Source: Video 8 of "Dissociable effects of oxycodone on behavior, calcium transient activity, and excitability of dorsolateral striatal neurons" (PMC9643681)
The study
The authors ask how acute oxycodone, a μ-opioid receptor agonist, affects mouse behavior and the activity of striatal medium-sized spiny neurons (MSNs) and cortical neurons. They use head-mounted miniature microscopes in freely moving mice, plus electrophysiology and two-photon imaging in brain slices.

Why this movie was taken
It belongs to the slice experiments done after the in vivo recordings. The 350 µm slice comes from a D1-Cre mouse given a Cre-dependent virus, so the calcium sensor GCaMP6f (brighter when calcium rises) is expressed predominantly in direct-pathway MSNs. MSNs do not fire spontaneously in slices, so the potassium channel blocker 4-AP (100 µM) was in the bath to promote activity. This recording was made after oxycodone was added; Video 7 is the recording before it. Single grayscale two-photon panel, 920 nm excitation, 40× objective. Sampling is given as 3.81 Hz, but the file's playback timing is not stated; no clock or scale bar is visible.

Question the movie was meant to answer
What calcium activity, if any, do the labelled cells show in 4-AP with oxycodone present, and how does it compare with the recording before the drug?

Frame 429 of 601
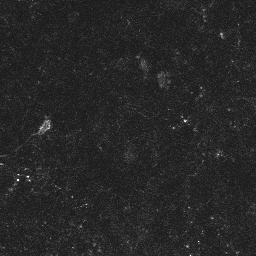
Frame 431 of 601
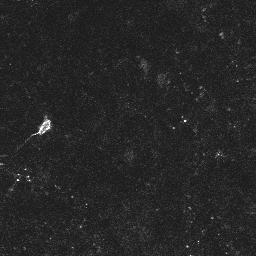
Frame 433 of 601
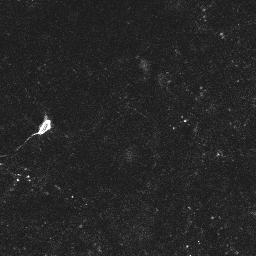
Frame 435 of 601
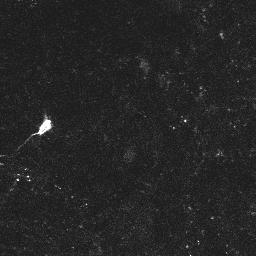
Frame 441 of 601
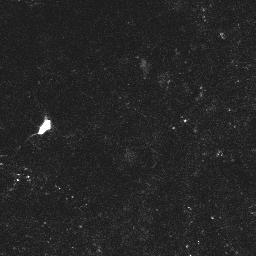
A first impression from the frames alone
The only field-wide synchronous calcium event comes while oxycodone is present and overall activity is low. Seen: at frame 429 one MSN with its dendrite, a neighbouring MSN and the neuropil brighten within the same sample or two. All but the first MSN fade by about frame 433. The rise is patchy and the puncta stay in place, so tissue movement or a lamp change is unlikely. According to the notes, Video 7 is much busier but has no shared event this large. Established: 4-AP can synchronize glutamatergic or GABAergic networks in other slices. Inference: μ-receptor activation may lower asynchronous drive or disinhibit part of the circuit, leaving activity rarer but more coincident. Slow build-up of 4-AP or a chance event could explain it equally well, since there is only one.

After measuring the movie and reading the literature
One field-wide calcium flash with oxycodone present
In one brain slice quietened by oxycodone, the only clear activity in 601 frames was a single calcium flash across the field in which two of four measured neurons fired together; one event cannot show that the drug caused it.

The drug claim cannot be tested here: there is one event, one oxycodone slice movie, and no 4-AP vehicle, naloxone or blocker recording. What can be checked is whether the event is real and unmatched before the drug.

It is real. After about 428 quiet frames, 77% of image blocks brighten within one two-frame sample and the masked neuropil jumps 39 robust SD. Of four measured somata, two respond beyond their surroundings: one MSN begins a long discharge and one of a neighbouring pair gives a brief small transient; the other two do not. The neuropil fades with a time constant of 2.6 frames, the first MSN about five times more slowly.

A gain change, movement or glow from the bright cell does not fit: bright puncta hardly change, registration is stable, and neuropil is near rest when the MSN peaks. A left-right gradient persists at matched brightness. Two measurements are less kind. The diffuse part is nearly additive, and only 5 of 11 small patches are individually still raised in the next sample. The patches are secure as a group, not one by one.

Before the drug, the same two cells are busy, with 20 and 5 detected rises, and no field-wide event occurs. A copy at half size would always have been found, at quarter size in 85% of trials. But 0 of 5 coincidences between the two cells is what chance predicts (0.83 expected, P = 0.43), so the earlier movie does not show special independence.

The paper plots part of this. Figure 7's two traces are these cells, and their lone post-oxycodone transients line up. The text treats them as reduced activity. What is left as new is the field-wide rise and the point that two cells scored with one remaining event each shared a single network event. Figure 7's time scale implies about one second per movie frame.

The likeliest explanation is a rare 4-AP population discharge. The same group reports synchronous 4-AP oscillations in human cortical slices, striatal slices synchronise under NMDA, and these slices included cortex. Against it, the event did not repeat rhythmically. Oxycodone may have helped, but one event against none is a coin toss, later recording also means longer 4-AP exposure, and related work finds mu receptors suppressing thalamic drive while delta receptors disinhibit cortex.

The observation is confirmed; its cause and mechanism are undecided. Counting neuropil events in time-matched 4-AP slices with vehicle, oxycodone and naloxone would decide it.

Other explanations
(1) Oxycodone made activity rarer but more coincident: about 12%. For: event only in the drug movie, all other detected firing of the two cells gone; both sEPSC and sIPSC frequency fall in the paper. Against: 1 v 0 events in equal windows gives one-sided P = 0.5; in Video 7 coincidence was already at chance, so no change in pairwise synchrony is demonstrable; in a related circuit MORs suppress thalamic drive and DORs disinhibit cortex (PMC6541437).
(2) Slow build-up of 4-AP, or chance: compatible with, and counted within, the 70%.
(3) mGluR5/astrocyte-linked slow synchronous calcium activity (PMC3893197): about 5%. Against: onset within one two-frame sample and a tau of 2.6 frames.
(4) Spreading depolarisation: about 3%. Against: no front at this sampling, no registration shift, recovery in a few frames.
(5) Optical or mechanical disturbance: about 10%. Against: left-right gradient, small puncta change, gradual decay, two cells recruited. For: the diffuse part is near-additive and its fine texture weakly reproducible. A disturbance that truly excited the tissue is not excluded.

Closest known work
Nearest: PMC9643681 (source, opened) plots the same two somatic transients; left as new are the field-wide neuropil rise and the remark that the two cells' only events are shared.
PMC7099654 (opened, passages): synchronous GABA-dependent 4-AP oscillations; human cortex, electrophysiology, rhythmic, no opioid.
PMC3818482 (opened, passages): spontaneous multicell synchrony peaks in striatal slices under NMDA; different drive, no opioid.
PMC3893197 (opened, passages): synchronous slow calcium oscillations in striatal neurons and astrocytes; different kinetics and mechanism.
PMC6338468 (opened, passages): field-wide synchronous neuropil GCaMP rises in striatal cholinergic cells, in vivo; different cells, no 4-AP.
PMC6541437 (opened, passages): MOR and DOR effects on thalamo-cortico-striatal circuit; mechanism only.
PMC5723306 (opened, search terms gave no match; abstract only): DAMGO effects on striatal LTS interneurons.
PMC10615848 (not opened, abstract): GABA waves pacing hippocampal epileptiform discharges.
In nine open-literature searches I found no 4-AP population event in striatal MSNs under a mu agonist; that is not proof of absence.

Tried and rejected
Gain change, spill-over from MSN1 and movement: rejected. Light leak: unlikely from the persistent left-right gradient at matched brightness, not fully excluded. Insensitive test in Video 7: rejected for events of half size or more, mostly for quarter size. Loss of pre-drug independence: not shown, because pre-drug coincidence is at chance with only five cell-2 events. Neuropil rise locked to single-cell events in Video 7: none. Frame-difference correlation of the two cells is about 0 in both movies, so this statistic does not show the event and was dropped. Order of onset: unresolved, frame 428 is not decoded, and the main file cannot be reopened at full rate.

